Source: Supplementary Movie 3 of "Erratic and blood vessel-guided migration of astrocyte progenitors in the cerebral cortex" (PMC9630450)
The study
The authors label cells that arise from the cortical ventricular zone by electroporating plasmids into mouse brains at different ages, then follow the cells by time-lapse imaging and fate analysis to learn how astrocyte progenitors reach their positions.

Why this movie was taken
It is the movie version of Supplementary Fig. 3f, which examines cells labelled after birth (other experiments label before birth). The plasmids are a Tol2 transposon carrying CAG-mCherry plus its transposase, so the label is kept through cell division; it is not specific to one cell type. mCherry is shown in magenta. Single panel; printed labels mark CP (cortical plate) and WM (white matter), with a white bar at the left between them. According to the general slice methods: coronal slices 250 µm thick, confocal, about 10 planes (~50 µm) merged, one image every 10 to 30 min. The printed clock (00:00:00 to 00:00:11) has no stated unit and does not fit this interval if read as seconds. The exact labelling day (probably P1), slice age and scale are not given.

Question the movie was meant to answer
How, if at all, do the postnatally labelled cells move within the slice over time?

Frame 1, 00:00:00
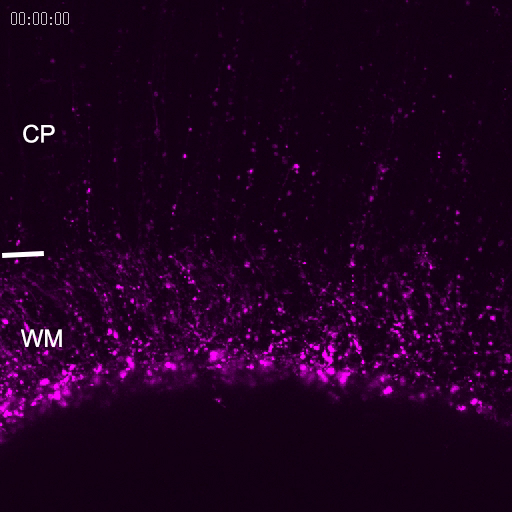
At the start, most of the labelled population still lies close to where it was born. Electroporation delivers plasmid to cells lining the ventricle, and Tol2 integration then lets them and their descendants keep making mCherry. The brightest, most crowded cells accordingly line the curved inner border of the tissue, facing what is probably the ventricular space. Labelled bodies and short processes thin out through the white matter, and the signal drops sharply at the cortical plate.

In the early postnatal cortex, neurogenesis for the cortical plate is over. Radial glia at the ventricle are retracting and transforming, while the germinal zone yields astrocyte and oligodendrocyte progenitors and olfactory bulb neuroblasts. CAG-mCherry cannot distinguish among these. The faint, beaded radial threads crossing the cortical plate are probably remaining radial glial fibres, perhaps with some fragmenting; the scattered dots there could be varicosities, debris or small cells. One bushy cluster near the boundary resembles a branching glial cell, but its identity is a guess.

The slice tests whether these late-labelled cells leave the white matter for the cortical plate, wander locally or stay put. This frame gives only their starting distribution, which could reflect recent birth, slow dispersal or settling in the white matter.

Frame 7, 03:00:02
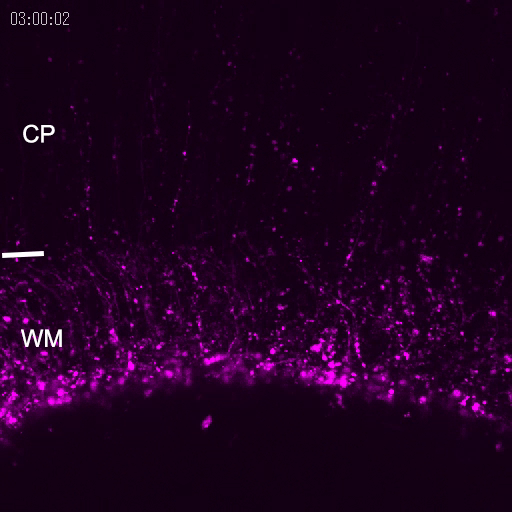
The labelled population stays mostly within the white matter and germinal border over these three hours, with local rearrangement but no clear wave of entry into the cortical plate. Many bodies and beaded radial threads in the cortical plate keep nearly the same positions, so those spots are probably varicosities or stationary cells rather than fast migrants. The clock advances in half-hour steps, so it can be read as hours.

Motility is clearest at the ventricular border. One labelled cell or cell fragment emerges from it, stretches out, then rounds up and moves farther into the presumed ventricle. It may be crawling out across the slice surface, or detaching; a phagocyte carrying mCherry is also possible. Nearby, a bright body lengthens along the border, perhaps beginning tangential movement.

Curved fibres in the white matter stand out more as the surrounding haze fades, which may reflect focal drift or bleaching rather than new growth. The bushy cluster near the boundary looks more compact, consistent with remodelling of its processes without migration.

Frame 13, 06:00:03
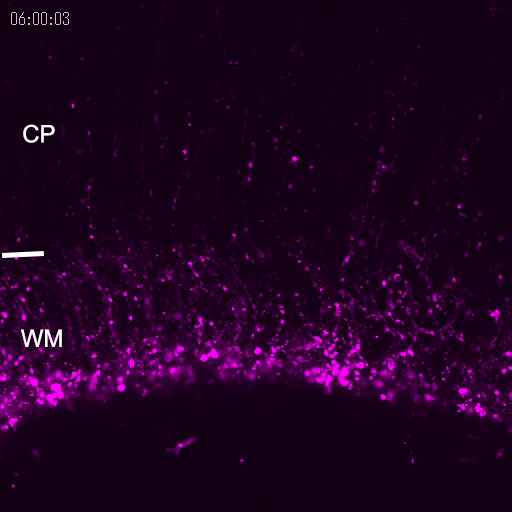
The white-matter population keeps remodelling locally, again with no visible stream into the cortical plate. There, the main beaded threads and bright spots hold their places for another three hours, strengthening the case for fixed varicosities or settled cells.

The cell beyond the ventricular border now looks alive and motile rather than shed debris. It curls, puts out a tail, stretches into a spindle as it moves farther away, then slows, shortens and forks at one end. That sequence suggests cytoskeleton-driven polarisation and probing for adhesion, probably on the slice surface or membrane. A migrating progenitor, neuroblast or mCherry-laden phagocyte all remain possible.

The elongated border body did not begin tangential migration as I suggested: it rounds up and stays nearly in place. A nearby cluster briefly bulges past the border, then loses the bulge, perhaps by retraction. The bushy structure near the cortical plate spreads into a longer, granular form, consistent with process extension, although focal drift could contribute.

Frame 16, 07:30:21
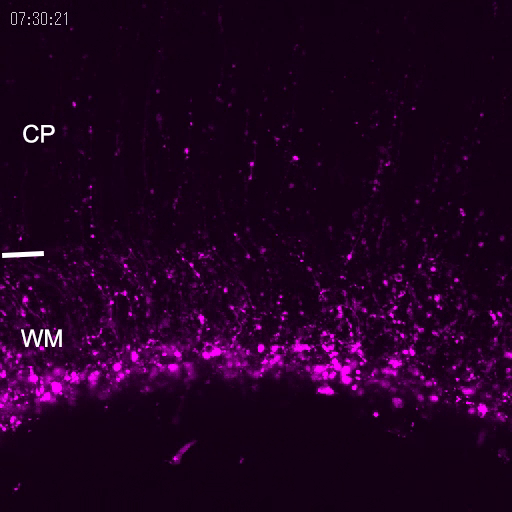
The labelled cells are still not entering the cortical plate; the clearest displacement is outward at the ventricular border. There, a bright body emerges from the dense cluster over the first hour and stays pressed against the tissue edge, while a smaller rounded cell farther along also shifts outward. They may be crawling over the cut or ventricular surface, or being extruded from a loosening germinal lining; this looks more lasting than the earlier bulge that retracted.

The isolated cell loses its fork, swings its long axis and becomes a curved spindle with a bright end facing away from the tissue. It travels little, so it is probably retracting a failed branch and repolarising. A faint strand also appears between it and the border, perhaps a process or a cell out of focus.

In the white matter, the bushy structure and several neighbouring fibres give way to scattered granules. My process-extension reading is therefore weakened: focal drift or process fragmentation fits better. Cortical plate threads stay put.

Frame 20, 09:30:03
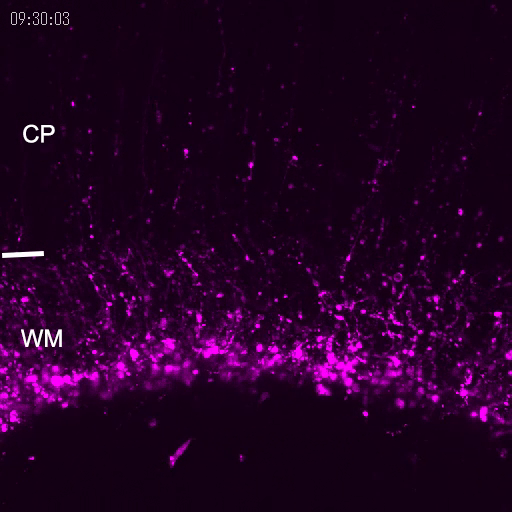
The labelled cells still do not enter the cortical plate; traffic outside the ventricular border now runs both ways. The faint strand shortens toward the tissue until nothing protrudes there, so it was probably a process or trailing cell being pulled back. A small body farther out steadily approaches the border while its neighbours hold position, which argues against whole-slice drift and suggests crawling, though passive transport is possible. Two other faint bodies appear outside the border, perhaps after leaving it or entering focus.

The isolated spindle stays anchored, repeatedly stretching and shortening with a bead at its outer tip, as if testing adhesions without gaining enough traction to advance. The flattened body at the dense cluster rounds up against it, so its exit has stalled.

Threads near the plate boundary and branched processes in the white matter look more continuous again. I now favour focal drift over fragmentation for their earlier loss, though some branches may be newly extended.

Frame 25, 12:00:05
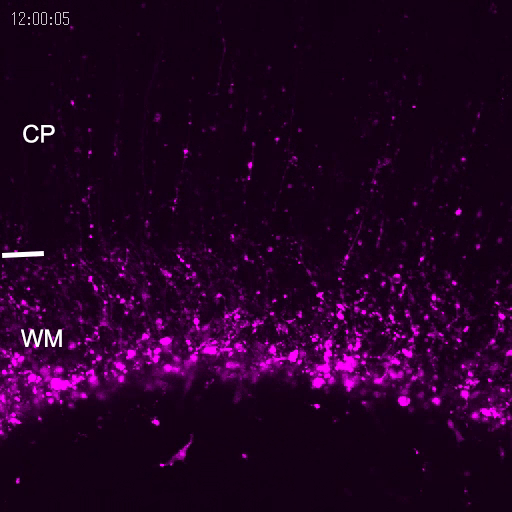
The labelled cells outside the germinal border stay motile, and the cortical plate gains no clear arrival from the white matter, although it is not wholly still. Beside one mid-plate radial thread a faint tangential spindle stretches into an oblique process by 10:30, and by 11:30 a broad, irregular body lies slightly farther out. This is probably one labelled cell exploring within the plate, though focus could contribute; the main threads and spots keep their places.

The isolated spindle now looks bipolar: its outer process lengthens and keeps a beaded tip, a thin process points back toward the tissue, and the body thickens between them. Tension from adhesions at both ends probably holds it there, rather than a failure to polarise.

The small rounded cell that left the border before 07:30 slides along beneath the dense cluster, slowly at first and then faster, while neighbours hold position; surface crawling is likely, though fluid could carry it. The body I saw approaching the border is a different one, and it turns back without entering. Farther along, a faint curved strand appears, lengthens and then shortens.

Inside the germinal border, one bright cell sends a process sideways by 11:00, then mostly loses it an hour later without clear body movement, consistent with local probing. Branched white-matter processes again look granular, so focal drift and fragmentation remain unresolved.

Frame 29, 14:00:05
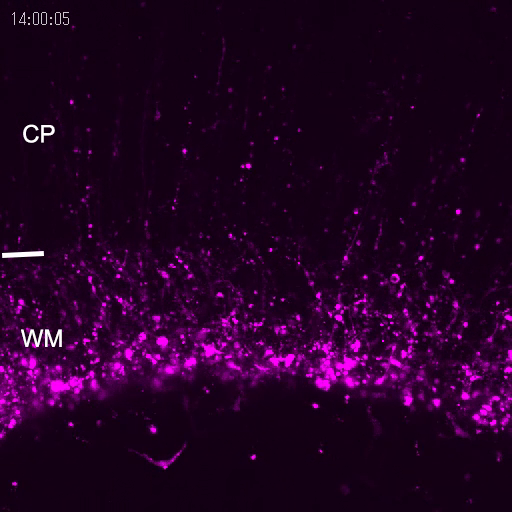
The isolated cell outside the germinal border is advancing in two steps, process first and body second. By 12:30 it sends a thin process beyond the beaded tip, and by 13:00 this process has lengthened and turned back toward the tissue. The body stays in the older arm until 13:30, then reaches the bend by 14:00 as that arm thins. My tethered-cell reading is therefore incomplete: the bead was probably an adhesion or steering point, and contractile force can still move the body once a new process has anchored. Migrating neuroblasts and glial progenitors can move this way, so the behaviour does not identify the cell.

A second faint strand appears outside the border and persists, so this edge stays active. Inside the border, one bright body rounds up by 13:00 and stays round, possibly before mitosis, but no division is visible.

The cortical plate still shows no arrivals. One settled spot there changes from radially elongated to a side-by-side pair at 14:00; reshaping, fragmentation or division are all possible.

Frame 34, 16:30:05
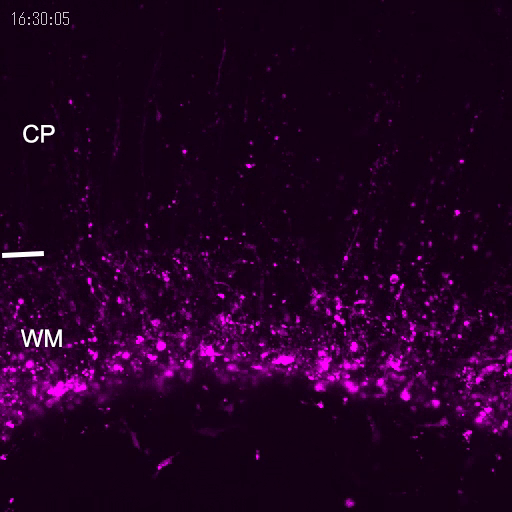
The isolated cell outside the germinal border probably divides. It draws in one arm and thickens at 14:30, and two small round bodies of similar brightness sit side by side by 15:00. By 15:30 both have elongated, and by 16:30 they are separate spindles, one nearer the tissue. At 15:30 the pair share, roughly equally, about the total mCherry signal the single cell had, so rounding, splitting and respreading fit mitosis, and would make it a cycling cell rather than a postmitotic neuron. A small neighbouring body breaks into a string of beads and fades at the same time, but it carried only about a third of the single cell's signal, so it is unlikely to be one of the pair. Progenitors and phagocytes can both divide.

Farther along the border, a faint oblique cell turns and extends a process parallel to the edge. In the outer white matter, a straight process leads to a body until 15:30, then disappears as the body becomes starlike, perhaps a migratory cell turning multipolar, though focus could contribute.

The cortical plate still gains no arrivals. Its paired spot becomes one flattened body without separating, which weakens division there.

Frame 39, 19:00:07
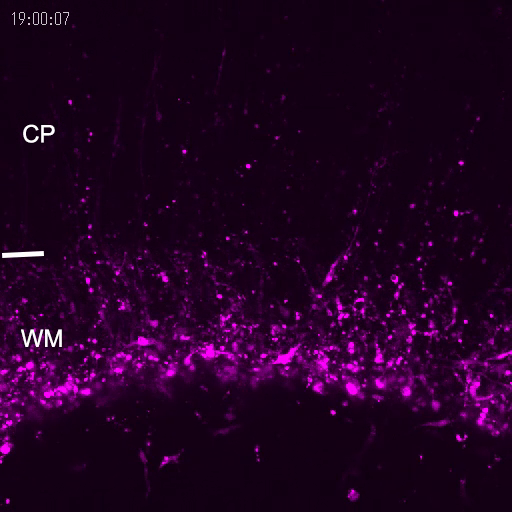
A labelled cell in the outer white matter polarises toward the cortical plate, the first convincing radial move in this movie. From the site of the earlier starlike body, and probably the same cell, a short process slants outward by 17:30. The cell is forked at 18:00 and draws into a straight shaft by 18:30. By 19:00 its thick, bright rear has moved outward behind a tapering process that reaches the plate boundary, while neighbouring spots stay put, which argues against drift. The process follows a faint thread already visible at 16:30, so it may be using a radial fibre as a guide. The multipolar state therefore looks transient, and the body has not yet entered the plate.

At the germinal border, a flattened bright cell also raises an oblique process without clear body displacement.

Outside the border, the two presumed daughter cells remain separate and change shape independently, in keeping with division. One lengthens away from the tissue; the other stretches by 18:00, then shortens and branches.

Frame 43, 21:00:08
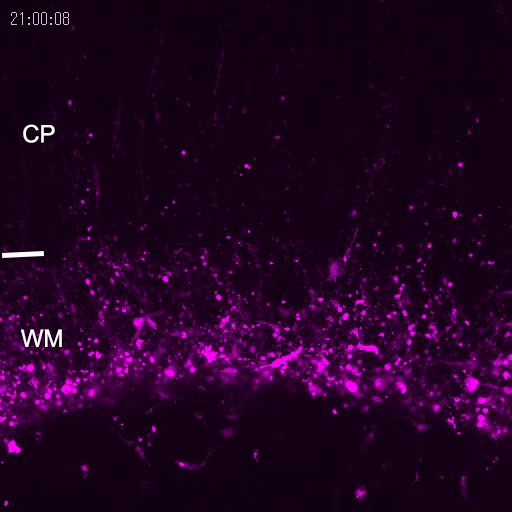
A labelled cell is now climbing through the lower cortical plate, the first clear radial migration beyond the boundary in this movie. A faint radial streak above the boundary at 19:00 becomes a slender, brighter body from 19:30 and moves steadily outward until 21:00, by roughly a tenth of the plate depth in view, while spots beside it hold position. Its thin rear process points back to the white matter, so it probably came from there, but the crossing was too faint to follow and it may have risen from deeper in the slice. Its shape fits movement along a radial fibre and does not identify the cell type.

The other radially polarised cell, in the outer white matter, stalls at the plate boundary. Its body moves a little farther out by 20:00 as it shortens, then stops. Its trailing process is lost and by 21:00 it is broad, dim and irregular, while the thin leading process persists. It is probably returning to a multipolar state; rounding before division or focal drift is also possible.

Deeper, a short radial cell turns tangentially between 20:00 and 20:30, and a flattened cell elsewhere moves slightly outward, then branches and stays.

Outside the border, one presumed daughter draws its branches into a long, curved process and shifts along the edge after 20:00. A lobed body approaches the border but appears as separate granules by 21:00, perhaps fragmenting.

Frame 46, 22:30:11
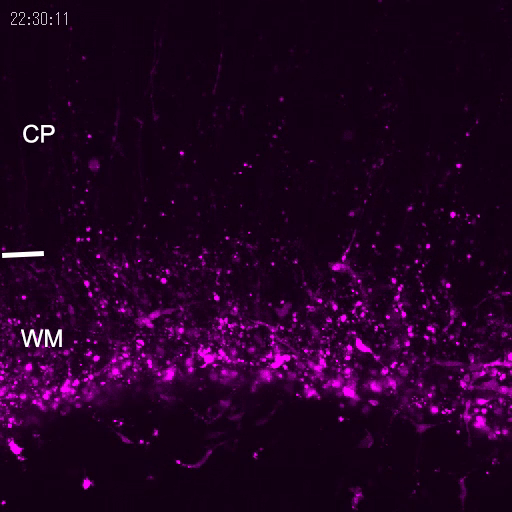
The migrating cell in the cortical plate stops and rounds up, probably to divide. It moves outward quickly until 21:30, as a bright body with a process ahead and a tail behind, then slows. By 22:30 its leading process is gone and the body is a bright, smooth sphere, with only a faint strand left below it. Since 19:30 it has risen about five times the width of this sphere, while neighbouring spots stayed fixed, so a labelled cell can move well into the plate. Withdrawal of the leading process and rounding fit entry into mitosis; a dying cell could also round, and no division is visible yet.

The cell stalled at the plate boundary is rebuilding its polarity rather than dividing. Its diffuse body becomes compact and brighter by 21:30, flattens sideways at the foot of the persistent leading process by 22:00, and by 22:30 has a new process curving back into the white matter. It still has not entered the plate.

Deeper, the tangential turn I described reverses within half an hour. The cell swings radially, then slants and extends a thin process toward the ventricular side, so these cells seem to keep re-choosing direction. Its elongated neighbour shortens into a compact body.

At the germinal border, a bright round body gives way by 21:30 to straight, crossing processes that persist, through spreading or a change in focus.

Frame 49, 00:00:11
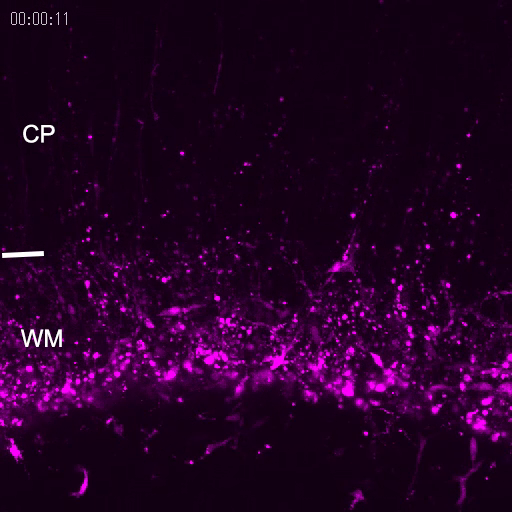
By 24 hours (the clock has rolled over), the cell that climbed into the cortical plate has probably divided there. The sphere elongates by 23:00, two elongated bodies lie in line along the radial axis by 23:30, and by 24:00 an unlabelled gap separates them, the lower one drawing back toward the white matter. A severed leading process could imitate the outer daughter, but rounding followed by two separating bodies favours mitosis. In fixed mouse cortex, early postnatal sister astrocytes move apart after division (PMC6814723), though this cell's type is unknown. A smaller bright body just above the boundary also shifts outward; it could be a granule or a small cell.

In the deeper white matter, the slanted cell moves toward the ventricular side along the process it had extended, fastest in the first half hour while nearby spots hold position. The body probably follows that process by contractile pulling. A tangential cell elsewhere stretches by 23:30, then gathers into a spindle farther along.

The cell at the plate boundary remains stalled. It keeps its leading process, but its inward process is replaced by one slanting the opposite way, so repolarisation continues without advance.

At the ventricular border, a process thickens at 23:30 and a spindle lies beyond it by 24:00, probably a cell leaving along it. A triangular neighbour also elongates and shifts outward. The border's crossing processes mostly fade, so "persist" was premature.

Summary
Electroporation labels cells lining the ventricle, and Tol2 integration lets their descendants keep mCherry, so the signal follows postnatal ventricular-zone derivatives without identifying their type. At the start they crowd the germinal border and white matter, while beaded threads, probably mostly radial glial fibres, cross the cortical plate. Reading the clock as hours, the white-matter population mainly remodels locally for about 16 hours. One cell outside the border extends a process and pulls its body after it (12:30–14:00), then probably divides (14:30–15:30). From about 17:30 an outer white-matter cell polarises radially, moves outward by 19:00 and stalls at the plate boundary. Meanwhile another cell, first seen low in the plate, climbs radially from 19:30 to 22:00, rounds up at 22:30 and probably divides along the radial axis by 24:00. Deeper cells switch between radial and tangential orientations, and one translocates toward the ventricle after 22:30. The main plate threads and spots keep their places.

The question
The movie answers this partly. Most labelled cells move by short, local, direction-changing steps and remain in the white matter and germinal border over 24 hours. Entry into the plate is rare here but probably not absent: one cell migrates about five cell diameters outward through the lower plate in about two and a half hours, and a faint cell seems to move within the mid-plate around 10:00–12:00. I could not follow either across the boundary, and a third cell is held there. In other work, cells labelled with Tol2 plasmids at P0 were found through the whole cortical thickness by P3 (PMC6814723), so 24 hours may be too short to see most of the entry. Half-hour sampling, merged planes, focus changes and crowding could hide slow or faint movers, and one slice cannot show whether limited entry is specific to postnatal labelling.

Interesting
First, one cell migrates into the plate and then probably divides there (19:30–24:00). It might seed the cortex as a glial progenitor and spread its daughters radially. I am confident of the movement, fairly confident of the division, and only guessing the type. A nuclear reporter with Sox9, Olig2 and DCX staining of the imaged slice would test this.

Second, motile cells accumulate beyond the germinal border, from one small object at 00:00 to about two dozen objects, many of them cell-sized, at 24 hours. They could be progenitors or neuroblasts escaping over the slice surface, or phagocytes carrying mCherry. The motility is clear and the origin is not; Iba1 staining would help.

Third, one radially polarised cell stops at the plate boundary while another moves on above it. This might reflect a local barrier, loss of a guiding fibre or a normal pause; the stall is clear, but its cause is a guess. Imaging many such cells in three dimensions every few minutes, with labelled radial fibres and alongside prenatally labelled cells, would help.

